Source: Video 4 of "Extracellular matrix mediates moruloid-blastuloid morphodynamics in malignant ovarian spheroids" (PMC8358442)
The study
The authors grow human ovarian cancer cells on non-adhesive dishes, where they form multicellular clusters (spheroids) like those found in the abdominal fluid of patients. They compare spheroids of different culture ages in shape, internal organisation, cell movement and extracellular matrix. An internal cavity in a spheroid is called a lumen.

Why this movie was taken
It is part of the basic description of older spheroids, here from the OVCAR3 cell line with no treatment stated; companion movies show spheroids from patients and from another line. Single panel, bright-field, no fluorescent marker; grey levels show only optical contrast. The methods describe spheroids cultured for 24 h or 1 week, the older ones being the type named in the caption, then placed on noble agar, covered with defined medium and filmed for 48 h at 15 min intervals. The 288 frames do not fit that schedule, so the interval and total time of this file are uncertain. No clock or scale bar is visible in the frames supplied.

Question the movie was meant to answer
Do the outline and interior of older OVCAR3 spheroids, including any lumen, stay the same or change over time, and if so how?

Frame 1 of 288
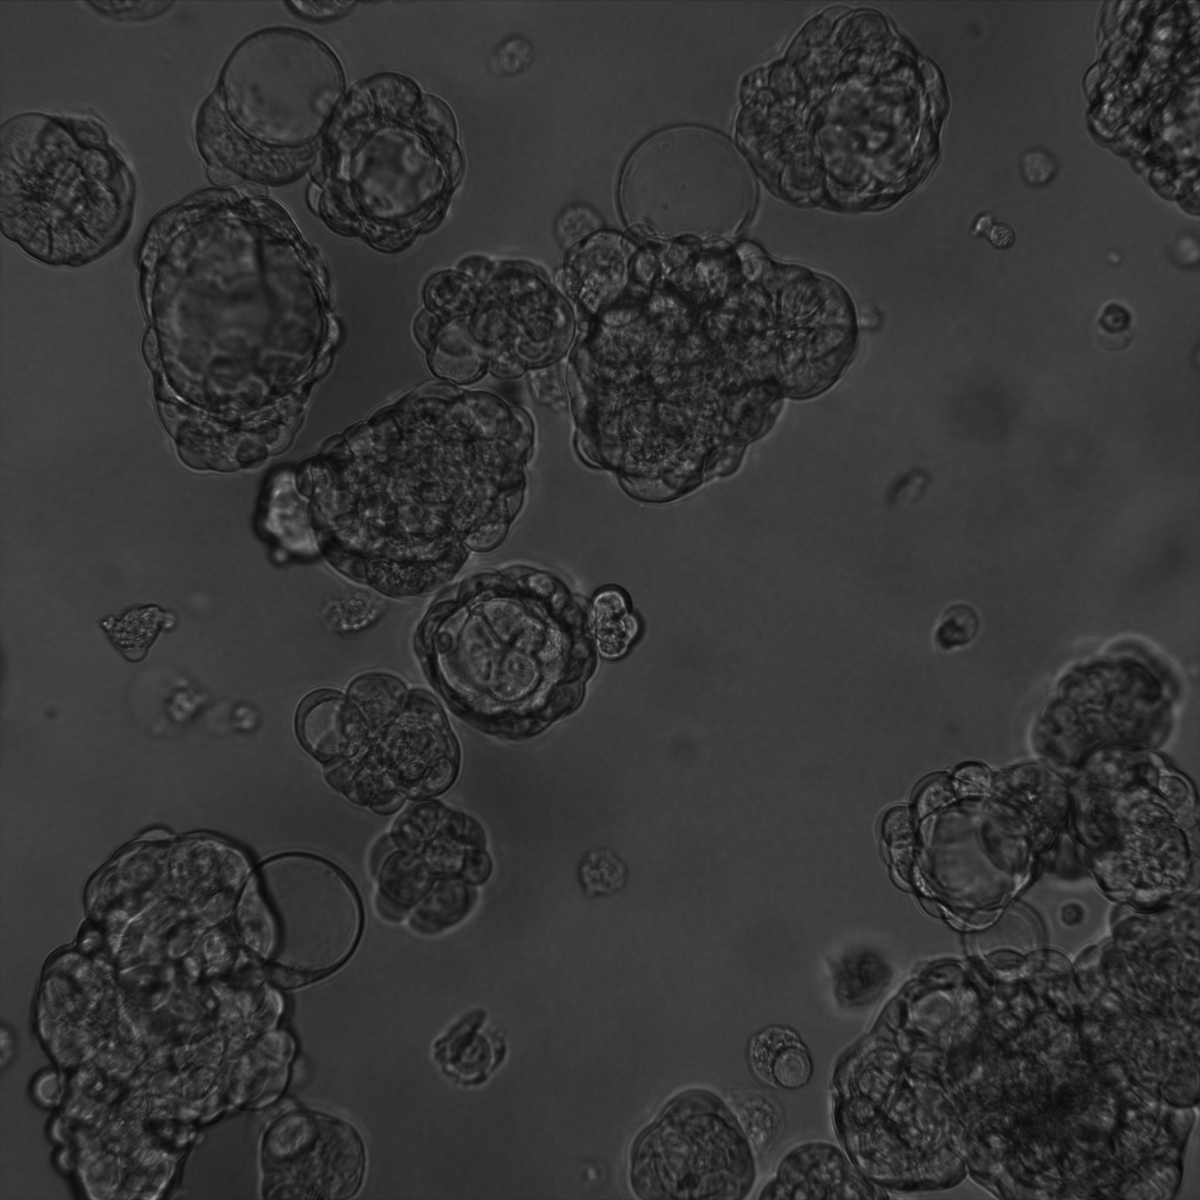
OVCAR3 cells, denied a surface to attach to, have stuck to one another and built clusters of very different size and organisation. In epithelial clusters generally, cadherin junctions hold cells together, actomyosin sets their tension, and tight junctions with polarised ion transport let fluid collect inside as a lumen; cavities can also open where inner cells die. A lumen's size then depends on secretion, leakage and wall tension, so filming over time asks whether these structures are finished or still being remodelled.

At the start, several states coexist. Some spheroids are already hollow: the large oval one and the round one near the centre each have a rim of cells around a clearer interior, and the central one holds rounded, partitioned bodies, probably cells within or overlying its cavity. Other clusters look solid and lobed, with cells bulging individually from the surface, although thickness could hide small lumens. Several clusters also carry smooth, transparent, thin-walled spheres. Their roundness suggests fluid under pressure, and the thicker crescent at the base of some suggests stretched cells or a hugely vacuolated cell, but bright-field cannot separate these from large blebs. Small loose bodies nearby are probably single cells and dead-cell remnants. One frame cannot show whether any cavity is filling or emptying.

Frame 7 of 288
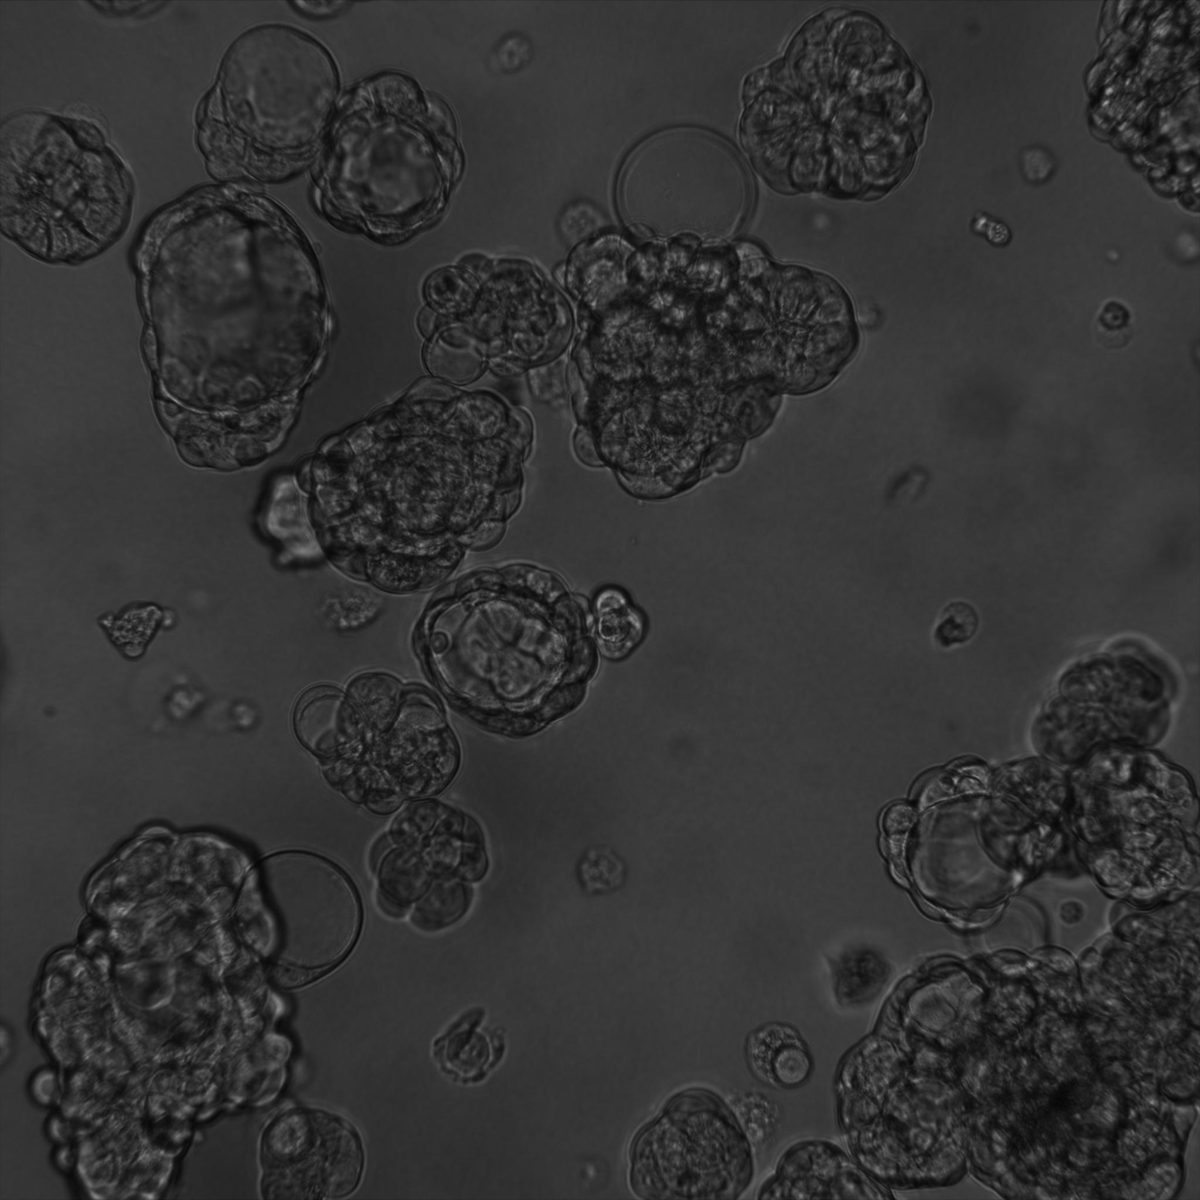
The hollow spheroids are already diverging, so lumen volume appears to be actively regulated rather than fixed. The cluster beside the upper thin-walled sphere loses about 15% of its projected area, a little under a tenth in diameter, and the clear oval inside it gives way to cells converging on its centre. This suggests that its cavity lost fluid, probably through leaking junctions or contraction of the actomyosin-rich wall, and that the surrounding cells closed inward. The loss is spread over several samples, with about half of it in one of them, so a slow leak that briefly worsens fits better than a single clean rupture. Rotation or a focus shift could also hide a lumen, but would less easily explain the smaller outline.

Its neighbours do not follow. The large oval spheroid stays inflated, and its rim looks somewhat smoother, perhaps from stretch. The largest thin-walled spheres hold their size, which argues against short-lived blebs, which usually retract within minutes, although the frame interval is uncertain. In the central spheroid, the partitions shift within an almost unchanged outline. Its wall may be turning or stretching rather than exchanging cells: hollow OVCAR3 spheroids elsewhere keep their cells largely locked in position (PMC12590526).

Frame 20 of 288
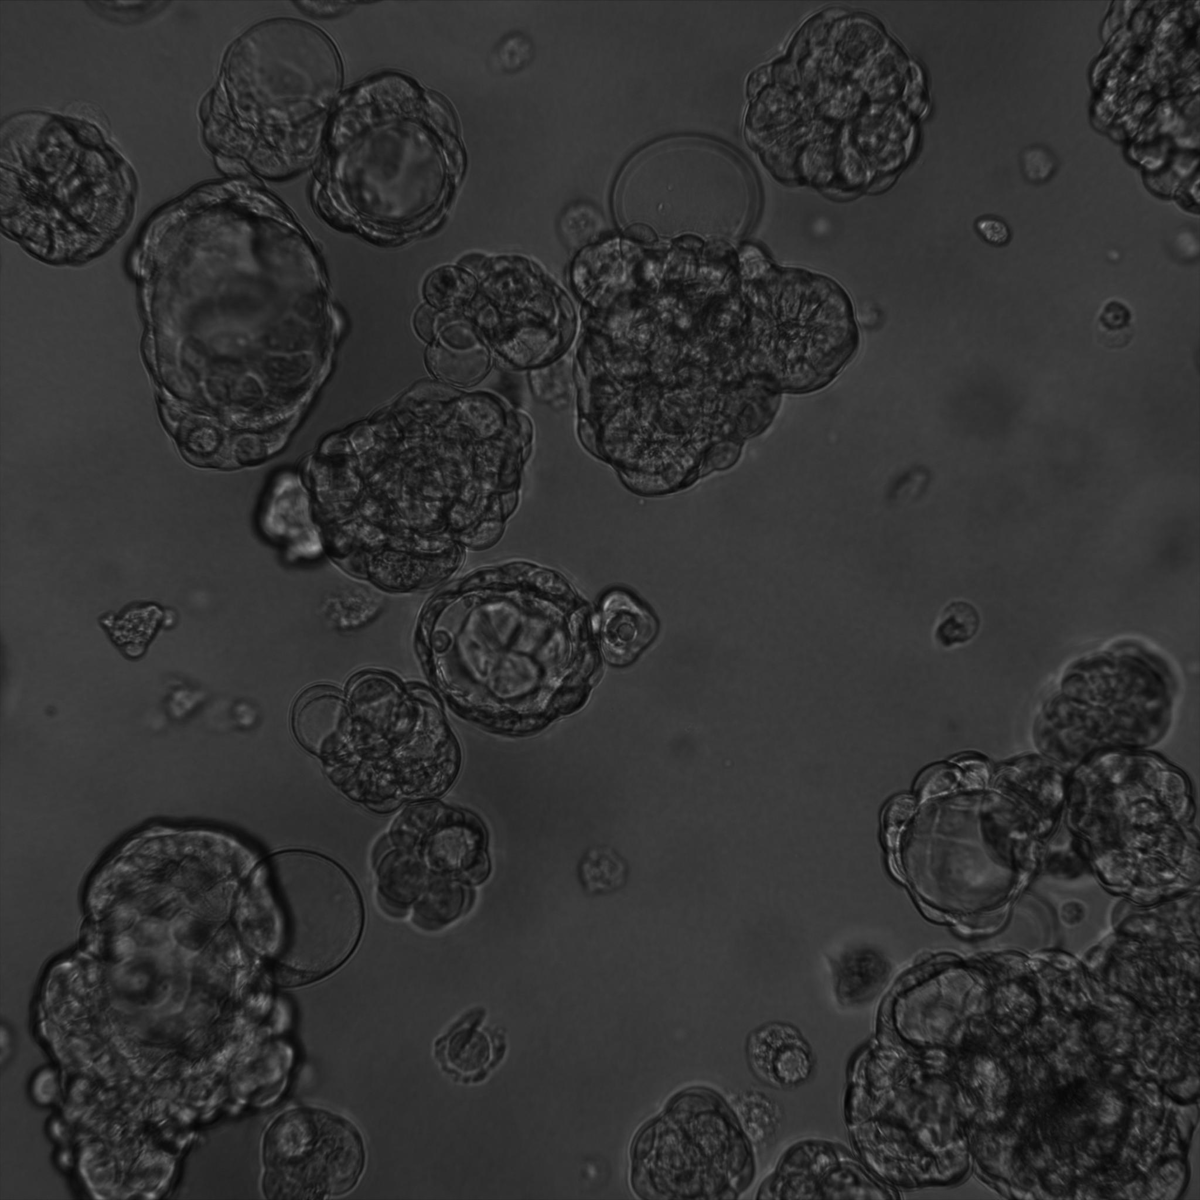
Filling now dominates over emptying: several clusters are opening or enlarging cavities, probably by secreting ions that draw water in by osmosis. The clearest case is the small lobed cluster below the central spheroid, where a round, sharply bounded clearing appears between its cells and widens over successive frames while the outline barely grows. Fluid may be collecting between the cells, or inside one as a vacuole; bright-field cannot tell which. In the large lower cluster bordering a thin-walled sphere, the knobbly upper surface becomes a smooth, taut rim and the interior clears, as expected if rising luminal volume stretches the wall cells. The cavity in the big aggregate opposite also widens and gains a clearer edge.

The cluster that shrank earlier stays compact, its cells bulging individually, so it has not refilled. Lumens therefore change independently, arguing against a shared osmotic shift in the medium. The large thin-walled spheres persist, further weakening the transient-bleb explanation.

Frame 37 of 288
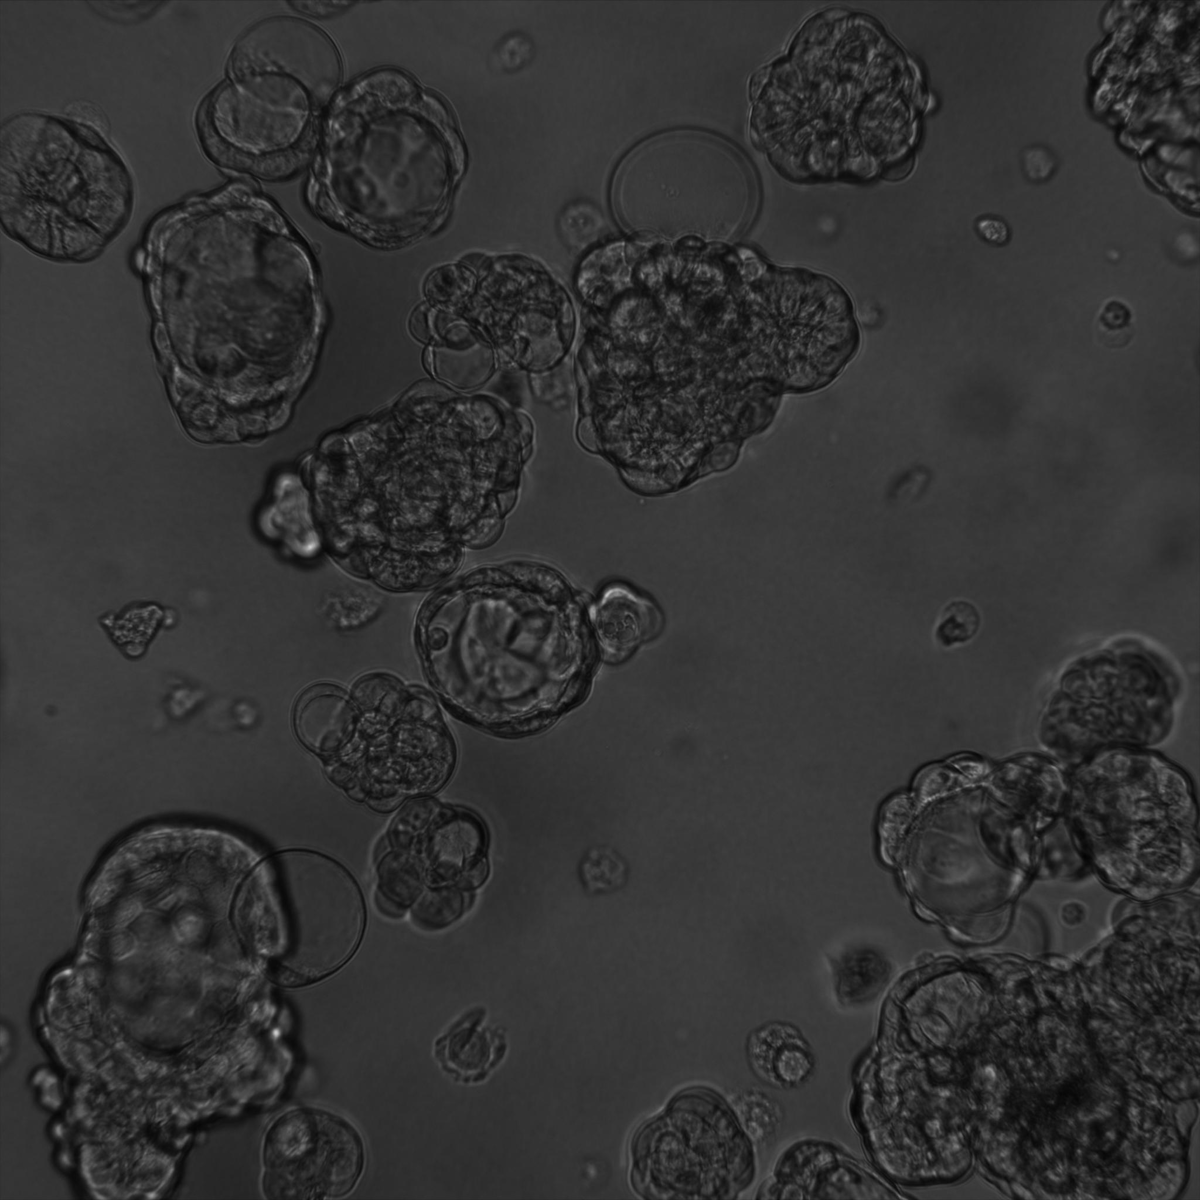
The large oval spheroid has abruptly deflated. It swells slightly at first, then between two neighbouring samples loses about a ninth of both its length and its width, roughly a fifth of its projected area, its rim becoming thicker and bumpier. Its lumen probably breached under pressure: fluid escaped through a failed junction or lost cell, and the stretched wall cells recoiled. It stops well short of complete collapse and then grows by only 2-3% in area, so the leak probably resealed and slow filling may be starting; the breach itself is not visible. Human blastocysts likewise collapse spontaneously, some losing over half their volume (PMC6993169). In other OVCAR3 spheroids, a fluorescent dye trapped in the lumen is lost at collapse and does not return on re-expansion (PMC12590526).

Meanwhile, the spheroid under the upper-left thin-walled sphere opens a round, sharply bounded cavity and acquires a smooth rim, probably as fluid collects inside it. The large lower cluster's wall keeps smoothing, consistent with continued inflation. These opposite responses argue for local control. Lumens can therefore fill gradually yet empty suddenly, unlike the more drawn-out early shrinkage.

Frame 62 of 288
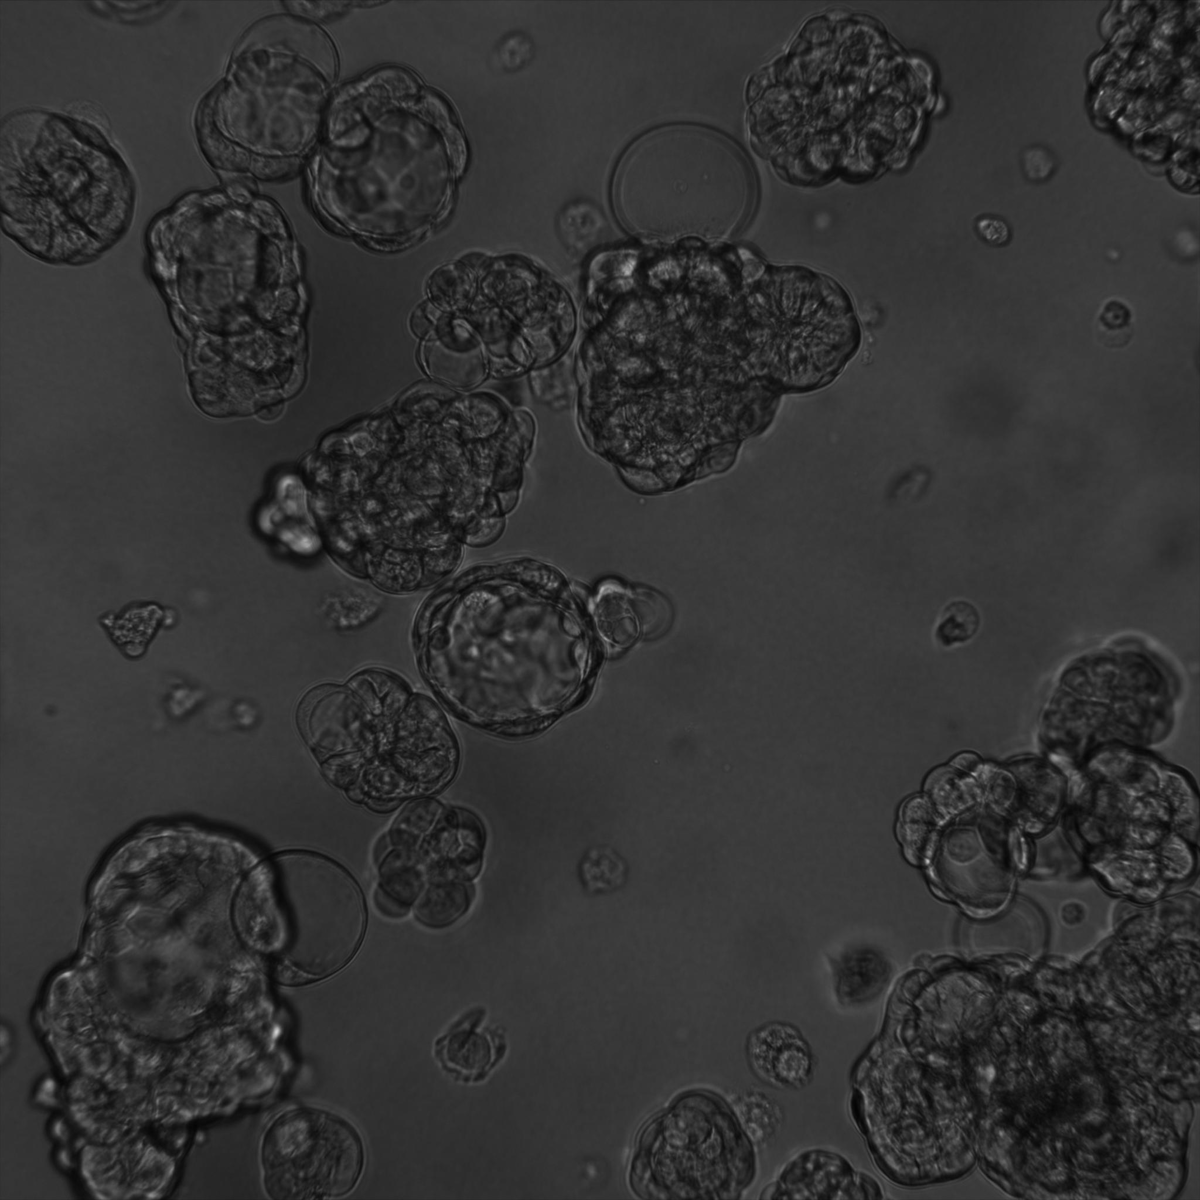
Sudden emptying now recurs, with each lumen apparently failing on its own schedule. The hollow spheroid in the chain above the big lower aggregate goes first, its cavity dropping by about a third in width between neighbouring samples. The large oval one, which has meanwhile refilled slowly until about a twentieth wider than at the start of the interval, fails one sample later. It loses about a fifth of both length and width over two samples, most of that in the first. Its wall folds into bulging cells around a smaller cavity, then it lengthens again by about a tenth. Filling, breach and resealing therefore probably repeat. Cell sorting could not shrink the outlines this fast, though the leaks themselves are not visible.

The small lobed cluster behaves differently: its round cavity narrows gradually over the last several samples to a small clearing, with little outline change. A vacuole or small lumen may be losing fluid slowly; a focus shift is possible. Meanwhile the cavity under the upper-left thin-walled sphere enlarges, and partitions inside the central spheroid shift within a steady rim.

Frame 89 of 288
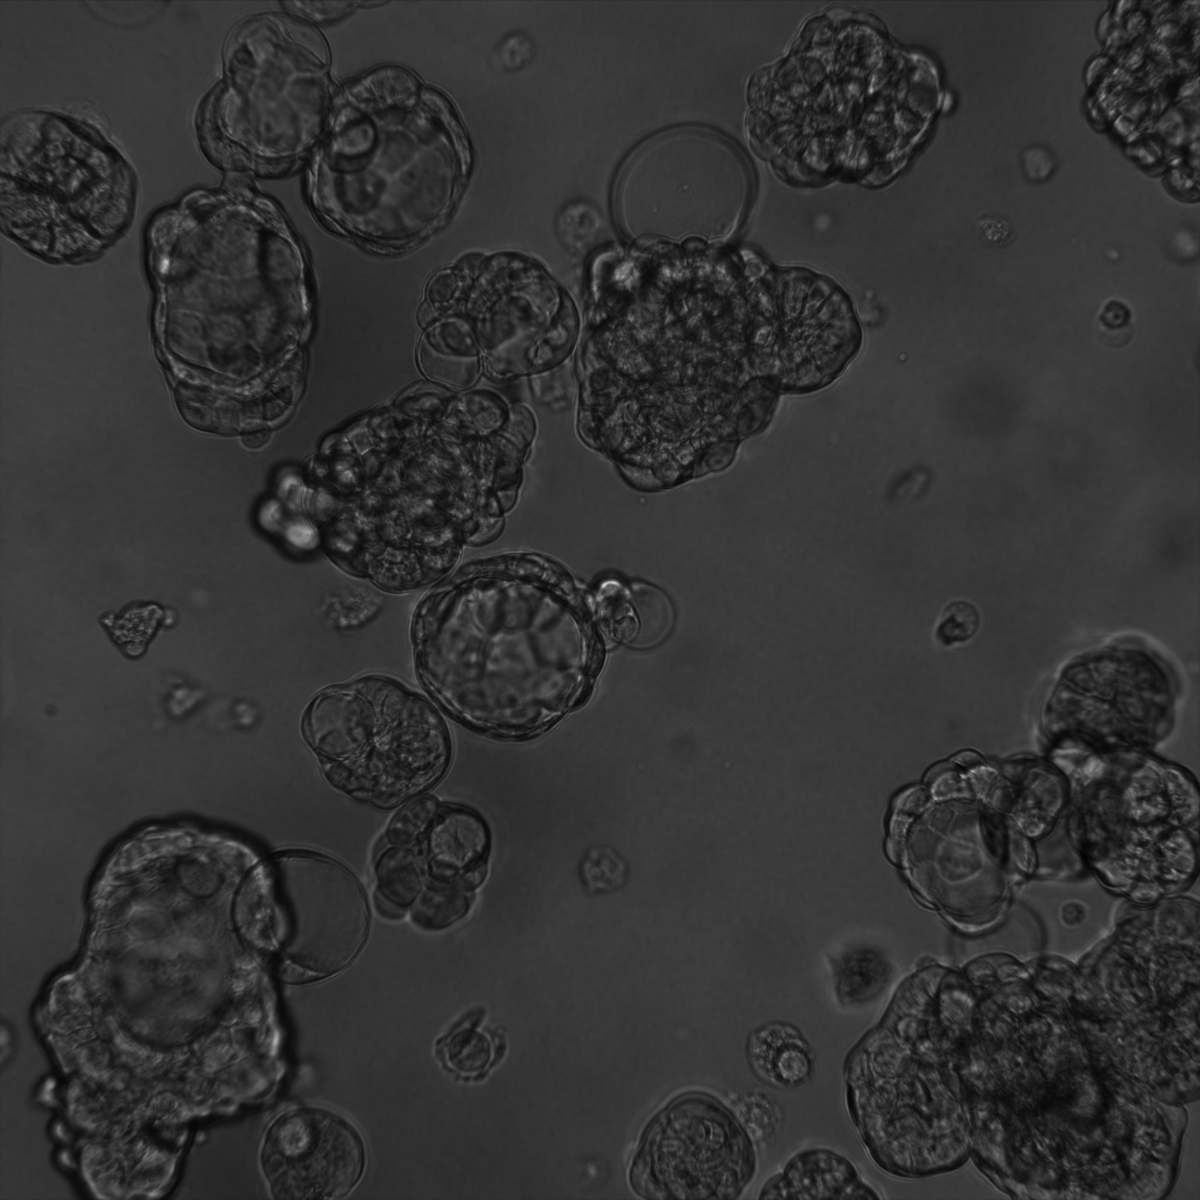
Refilling now follows emptying, which supports a repeating cycle of filling, leak and resealing. The large oval spheroid widens by about a tenth and lengthens a little less, while its cavity spreads from the upper half through most of the body and the folded wall smooths. The gain is steady from sample to sample, in contrast with the abrupt collapse, and suggests that junctions resealed and ion-driven fluid secretion continued. The hollow spheroid in the chain likewise regains cavity width in small steps. The small lobed cluster's shrunken clearing enlarges again to a broad round cavity, making a focus shift less likely as the cause of its earlier loss, though a refilling vacuole remains possible.

The adjoining big aggregate goes the other way: its upper cavity contracts as neighbouring cells bulge, probably through fluid loss or cells crowding inward. The cluster just below the central spheroid carries its thin-walled sphere from its flank onto its face within a few samples. Its outline becomes smoother and slightly smaller, but the sphere remains visible as a ring over the cells, so the cluster has probably turned rather than compacted. The central spheroid shows clearer polygonal cell borders within an almost steady rim, consistent with an intact epithelial wall.

